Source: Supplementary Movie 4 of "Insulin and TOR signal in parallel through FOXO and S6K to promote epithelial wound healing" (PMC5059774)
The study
The authors use a laser to destroy one or a few cells in the epidermis of living, anaesthetised early third-instar Drosophila larvae, film the healing, and test what insulin and TOR signalling do in it.

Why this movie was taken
It is part of testing whether insulin signalling activity changes around a wound. The larva carries tGPH (green), the PH domain of GRP1 fused to GFP and expressed under the tubulin promoter in all tissues. It binds the membrane lipid PIP3, so its place in the cell is used as a readout of PI3K activity, which insulin signalling raises. No other genetic change is mentioned. Single panel, one channel. Each frame is a spinning disk confocal projection of 57 planes spaced 0.28 µm apart. The printed clock runs from -8 to 160 min; negative times are before wounding. Many video frames are repeats (about 23 distinct images). Scale bar 29 µm.

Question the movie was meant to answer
Does the distribution of the PIP3 reporter in epidermal cells change after a laser wound, and if so where and when?

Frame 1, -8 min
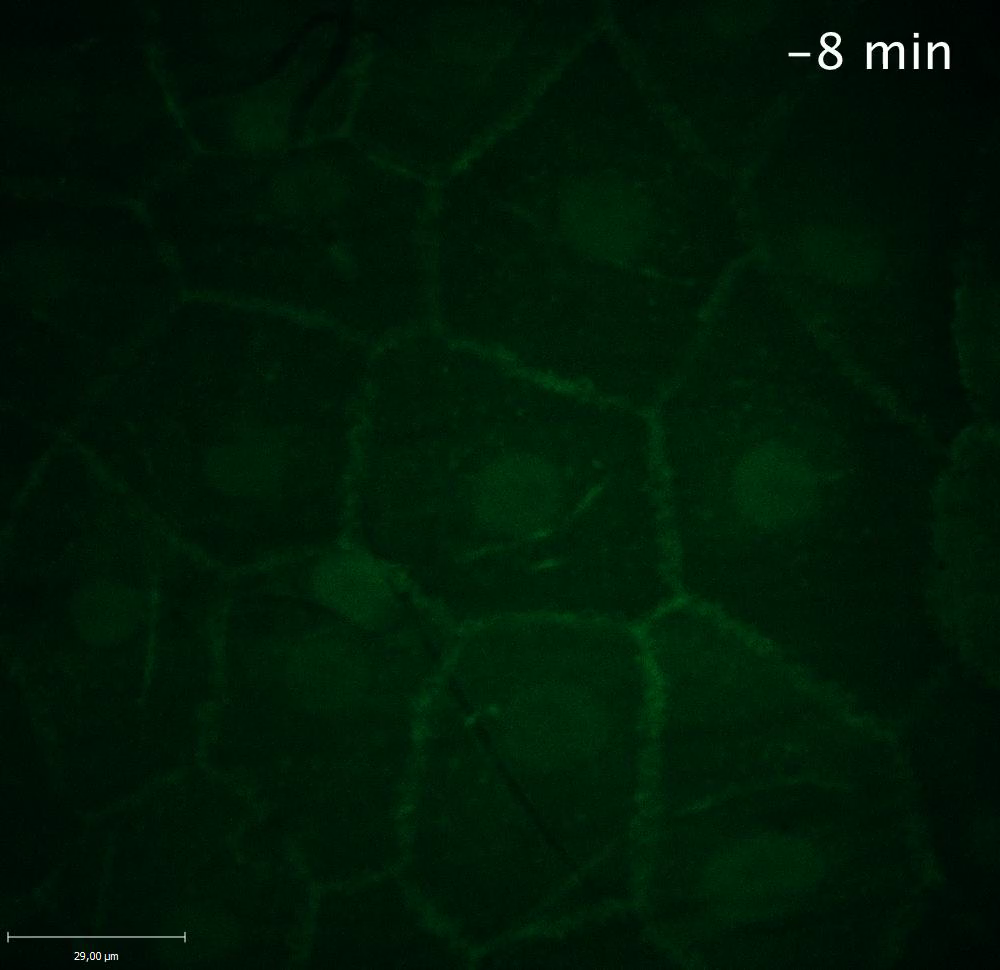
The larval epidermis is a single sheet of large, flat, non-dividing polyploid cells, which secrete the cuticle on their apical side and rest on a basal lamina facing the haemolymph. Here the cells form an intact polygonal mosaic, the central one roughly 50 µm across, each with a large round nucleus. Because these cells do not divide, a gap has to be closed by the survivors changing shape and spreading; in this tissue, other work describes an actomyosin cable and protrusions at the wound edge.

Insulin receptor activity recruits PI3K, which makes PIP3 in the plasma membrane; PIP3 then recruits Akt, which restrains FOXO and promotes TOR signalling. tGPH reports the PIP3 step by moving from the cell interior to the membrane. The experiment asks whether wounding shifts that balance, and in which cells.

Before wounding, tGPH is weak and fairly similar from cell to cell, with modest, uneven enrichment along cell borders and a diffuse pool in the nuclei. This suggests low resting PI3K activity, though each border stacks two lateral membranes in the projection, so some of its brightness is geometry. The thin processes crossing some cells are probably sensory dendrites or fine tracheal branches, since the reporter is expressed in all tissues.

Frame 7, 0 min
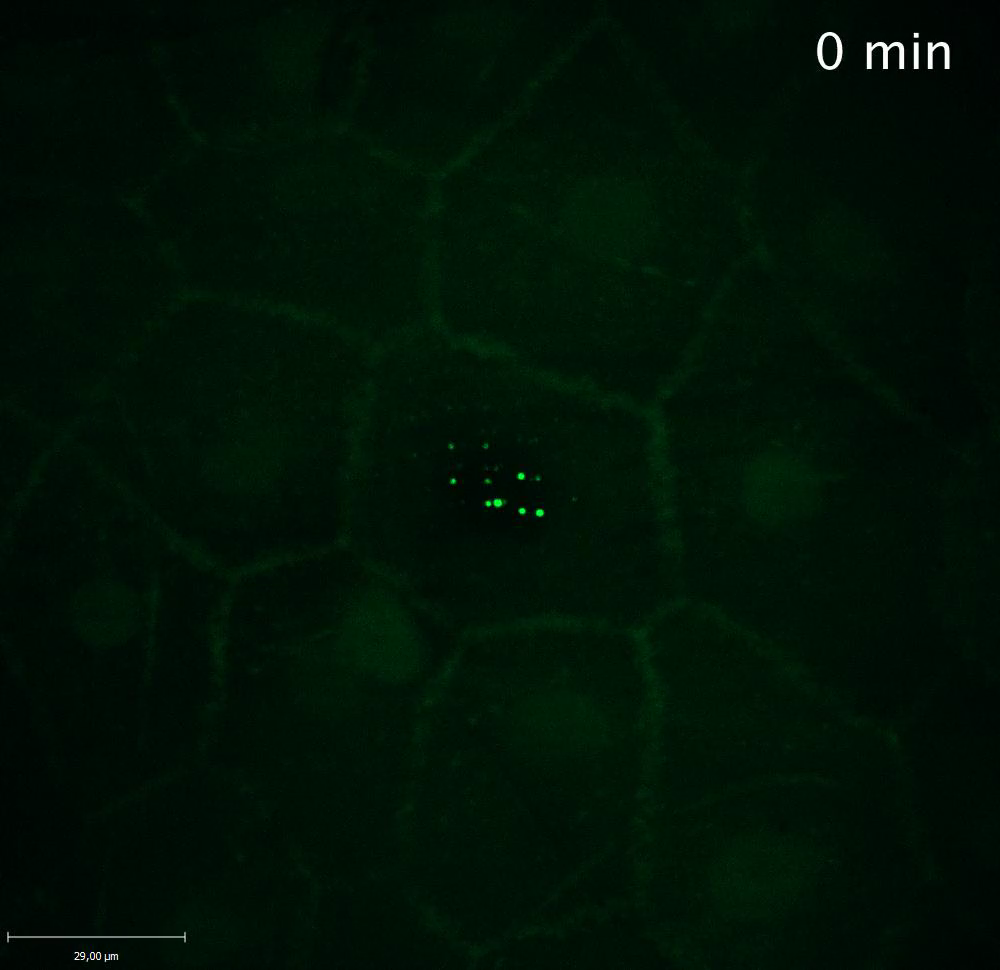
The laser has just hit the central cell over its nucleus. The nuclear tGPH pool and the thin process that crossed this cell are no longer visible, and a dark patch studded with regularly spaced bright points lies in their place. The points' grid-like layout suggests the pattern of laser shots, so they are probably burnt or autofluorescent material at the damage sites, not PIP3. The dark patch could mean bleached reporter, destroyed nucleus and cytoplasm, or both.

The damage is still local. The target cell's polygonal outline persists, and the neighbours keep their shapes and nuclei, with no visible recoil or spreading. Each outline includes the neighbours' own membranes, so it does not show that the target cell is intact.

The neighbours show no selective tGPH enrichment on the membranes facing the damaged cell. The dimming extends across the whole field, so it is more likely optical than a tissue-wide fall in PIP3. Any PI3K response to the injury has therefore yet to become visible.

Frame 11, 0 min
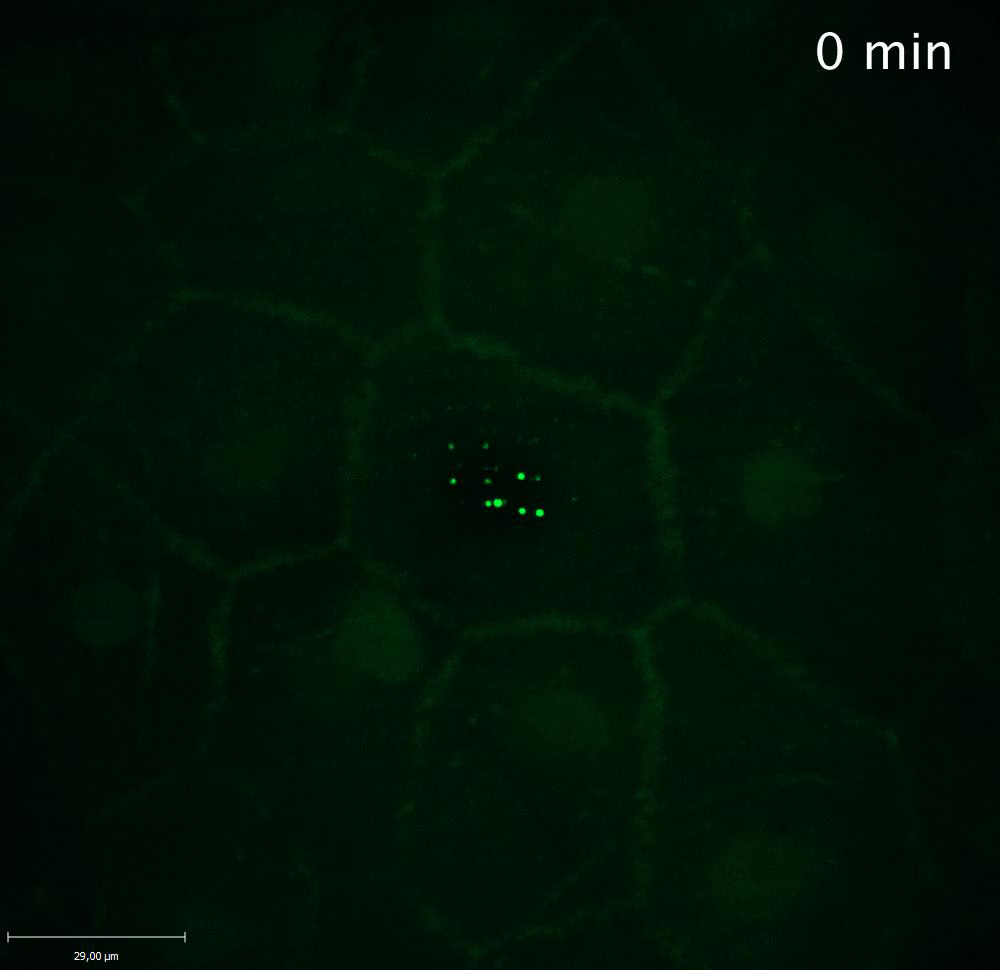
The epidermis shows no new response here: the clock still reads 0 min and this is a repeat of the same image, so no biological time has passed. The neighbours' nuclei, their tGPH-marked borders and the damage points in the target cell are all unchanged. This stillness therefore says nothing about how quickly the surviving cells sense the wound or whether PI3K responds to it.

The image remains useful as the post-wound baseline. A PI3K response in the neighbours should appear as tGPH rising on the membranes facing the damaged cell relative to their far borders and their own interiors. Comparing within each cell matters because the overall brightness fell at wounding.

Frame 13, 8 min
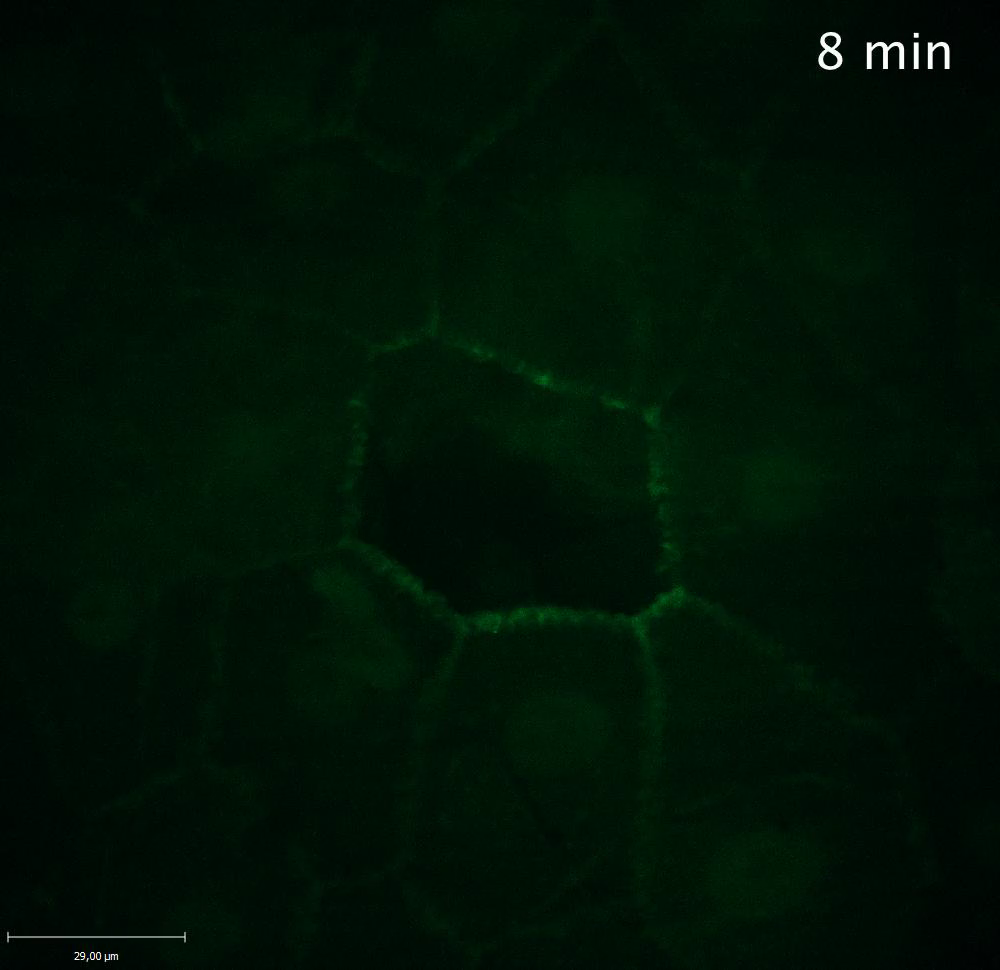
The surviving neighbours now respond to the injury: tGPH has become enriched on their membranes facing the damaged cell, forming a nearly complete ring by 8 min. Their borders with one another stay faint, particularly away from the wound. This is the within-cell contrast expected if PIP3 rises locally, so a general change in brightness cannot explain it. Membrane folding could contribute, but a border stacking two cells' membranes is a weak explanation, because the ring brightens as the target cell deteriorates. PI3K is probably being activated or retained at the wound edge; the reporter cannot show whether the insulin receptor is the trigger.

The target cell's interior has darkened well beyond the original damage, leaving only haze toward one side, which suggests that its soluble reporter leaked out as it lysed. The laser-site points have vanished, supporting transient damage material rather than PIP3. The ring's outline has barely contracted, so the PIP3 response precedes substantial closure.

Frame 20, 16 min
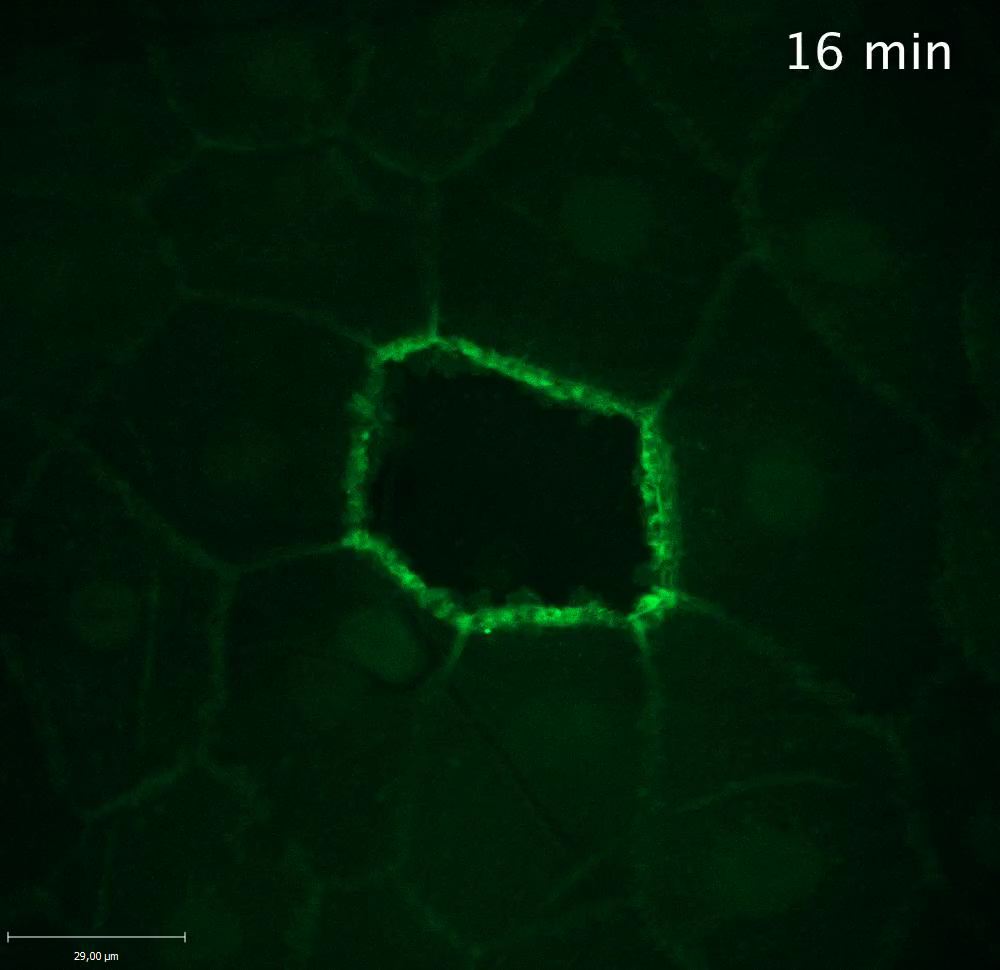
The surviving neighbours have greatly strengthened their response: tGPH now forms a continuous, much brighter band along every wound-facing membrane. Enrichment falls sharply where the neighbours meet one another, so each cell is polarised toward the wound. Distant borders are only slightly clearer, perhaps partly from focus. Such confinement suggests local PI3K activation or slower PIP3 removal at the edge, with diffusible reporter being captured there.

The band is also broader, several micrometres in places, and mottled, with thread-like folds along one side. Ruffled or piled-up membrane therefore probably contributes more than I allowed earlier; a general membrane marker would be needed to separate it from PIP3 density. Faint lobes reach into the gap, most clearly along one edge. They may be early protrusions, since PIP3 can promote Rac-driven actin assembly in other cells, or remnants of the dead cell.

The target cell's residual haze has gone, consistent with completed lysis. The wound outline has hardly shrunk, so signalling still leads closure.

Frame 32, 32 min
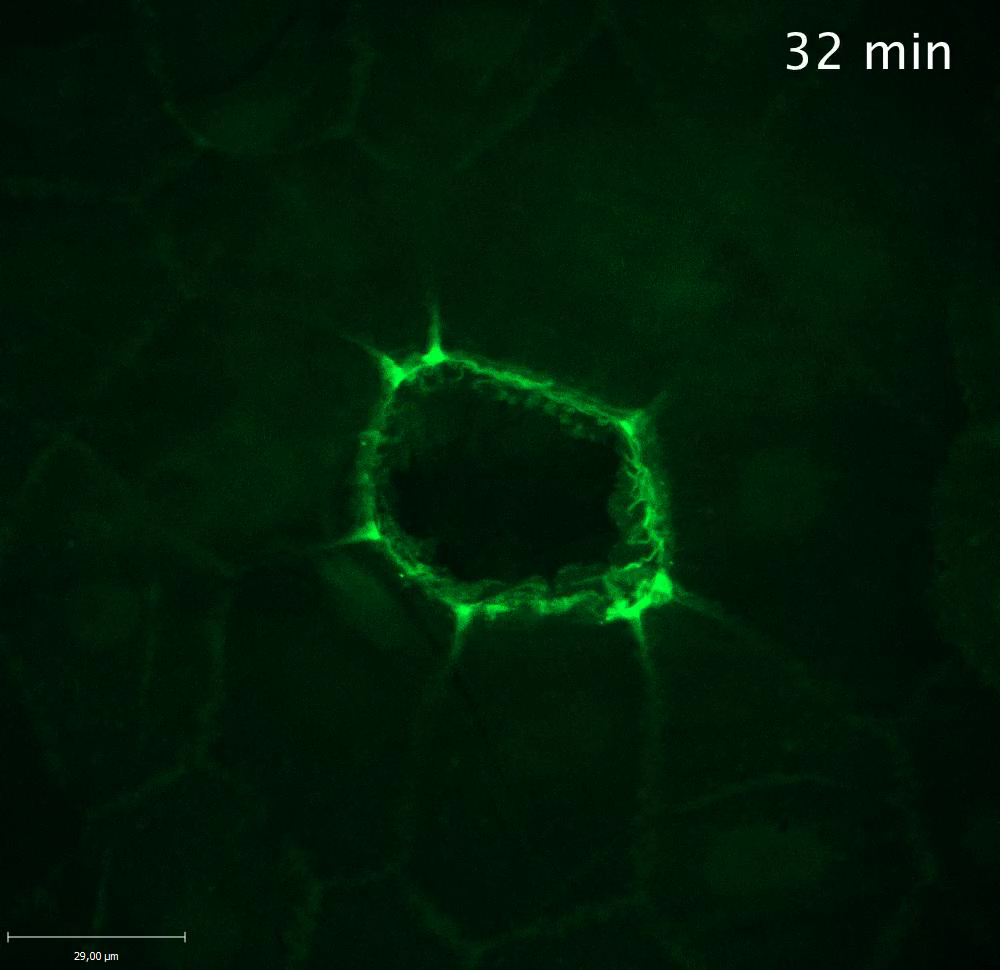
The neighbours are now turning their PIP3-rich edges into an active closing front, with the first clear inward movement. Most corners where two neighbours meet the wound have moved 2 to 4 µm inward, and the outline has become rounder, as expected if tension builds around the edge. An actomyosin cable could supply it, but tGPH does not show actin or myosin.

The mottled band has resolved into a narrower rim with scalloped, ruffled folds on its gap side, which appeared by 24 min and extend further by 32 min. Their growth favours living protrusions over dead-cell remnants, perhaps built through PIP3-driven Rac activity. Fainter haze further in could be thin lamellae or out-of-focus tissue.

tGPH is now strongest at the corners and tapers a short way along the adjoining cell borders. This could mean concentrated PI3K activity or membrane bunched by contraction. Distant borders have faded, probably partly through focus, so there is still no sign of a tissue-wide PIP3 rise.

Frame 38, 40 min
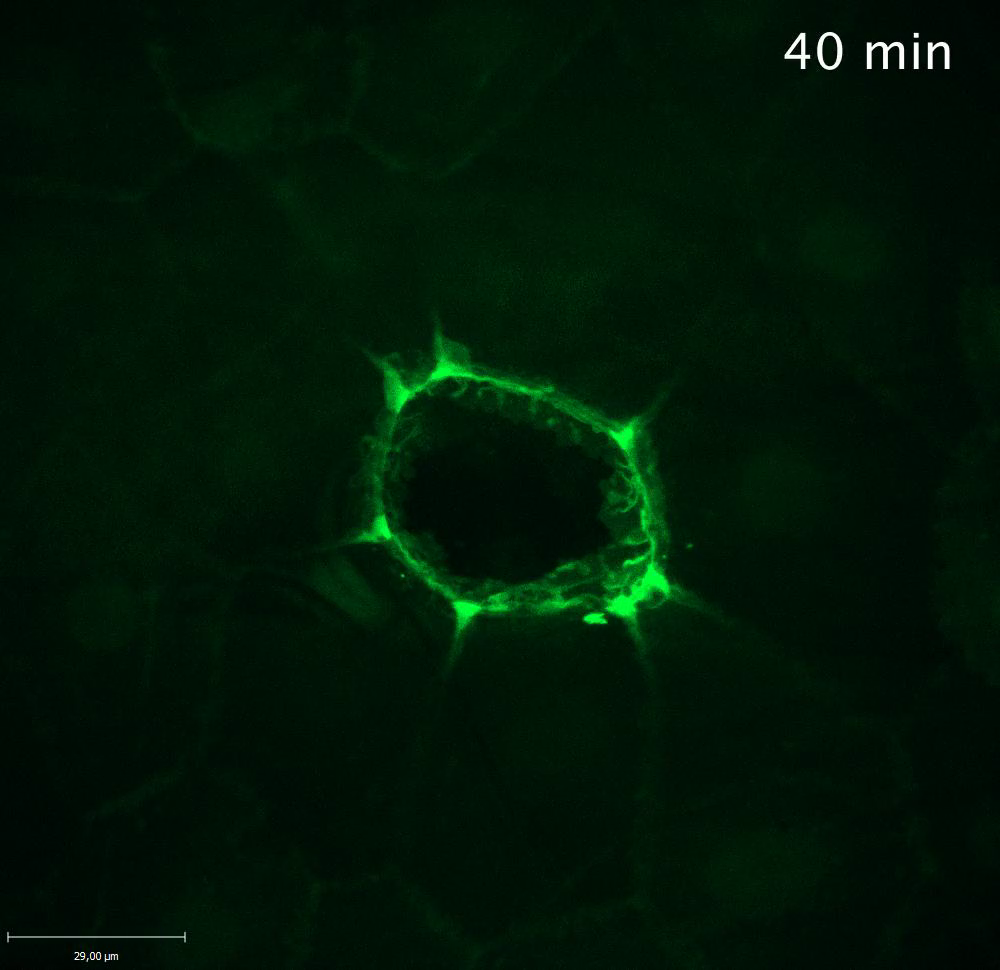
The neighbours are drawing their wound edges inward and probably tightening them as they do. Most corners moved another 1 to 3 µm in 8 min, farthest along the upper-left edge, and several mottled stretches of rim have resolved into a thin, smooth tGPH line running between corners. That shape suits a contractile cable under tension, although actomyosin remains unseen.

The cells also keep reaching past this line. On the gap side, PIP3-bearing folds and faint scalloped sheets persist and have changed shape, extending slightly farther at several places. This favours two cooperating parts, a contracting rim and lamellae ahead of it. Fainter tGPH just behind the line, including a new lobe beside one upper corner, could be membrane left slack as the edge advances.

A compact bright patch now sits just outside the lower rim; it may be shed or internalised membrane, but one frame cannot tell. Distant borders remain faint, so the PIP3 response is still local.

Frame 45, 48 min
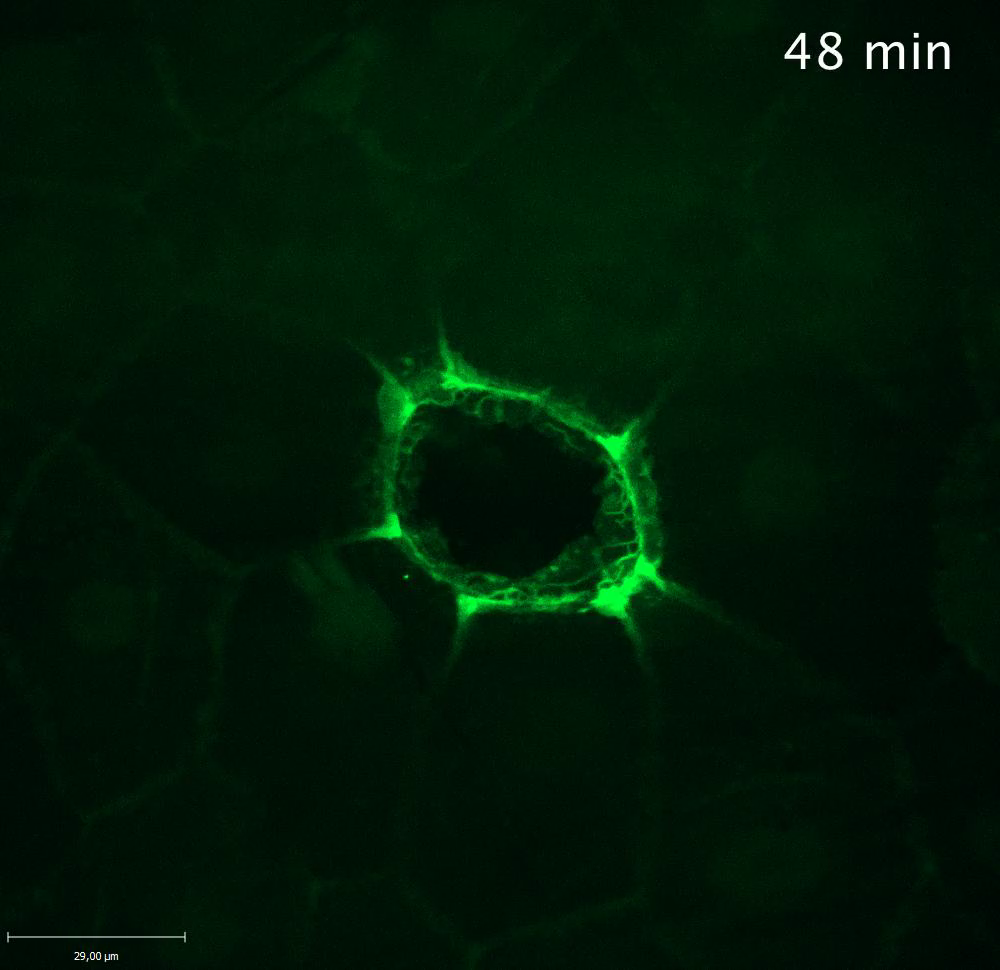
The neighbours keep closing the gap at a steady pace: most corners moved another 1 to 2.5 µm inward, the lower-left one least, so no phase of rapid contraction has begun.

The two closing modes are not equally visible everywhere. On the short upper-left front, the straight tGPH line has given way to a diffuse band with a thin, curved contour on its gap side. Here, membrane is probably spreading ahead of the rim, although tilt or slack could look similar. Elsewhere, fine PIP3-bearing folds have rearranged into branching threads, densest near the lower-right corners, where the narrow front between two corners is now almost uniformly bright. Crowded membrane probably adds to that signal.

A small ring has appeared behind the upper-left front and might be an internalised vesicle. The compact patch outside the lower rim has gone, so it was transient. Some distant borders are slightly clearer, plausibly through focus, but PIP3 enrichment remains overwhelmingly at the wound edge.

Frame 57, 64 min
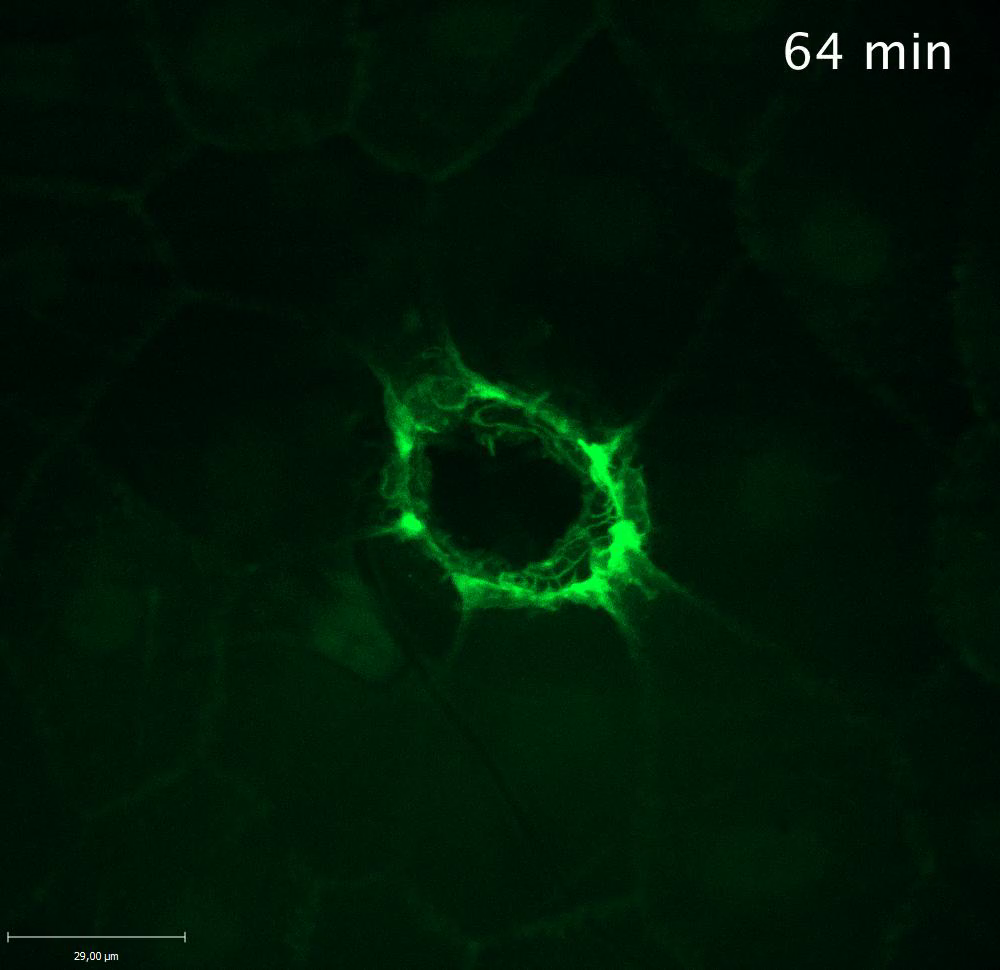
The neighbours are still closing the gap, now with membrane spreading as clearly as the rim contracts. Most corners moved about 3 to 6 µm over 16 min, steady or slightly faster than before. The dark opening shrank from roughly 31 by 25 µm to 25 by 20 µm, somewhat more than the rim, which suggests that PIP3-bearing lamellae are covering ground ahead of it.

The upper-left front has lost its tight line completely. Its two corners have moved apart and lobed sheets and loops fill the space between, so that cell is probably spreading rather than cinching. The small ring there gave way to these loops, so folded membrane now seems likelier than a vesicle. Similar loops lie behind the rim on both flanks, fitting slack membrane left by the advancing edge.

tGPH is concentrating in large masses at the lower-right corners, where crowding probably adds signal. A thin dark line runs away from the wound past a small bright body overlying the lower-left neighbour. Both were there before wounding, and that neighbour has its own paler, round nucleus, so they are probably a gas-filled tracheal branch (PMC3445489) and its cell body rather than a fold made by closure. Upper distant borders are clearer as haze there fell, so this is no evidence that PIP3 is spreading.

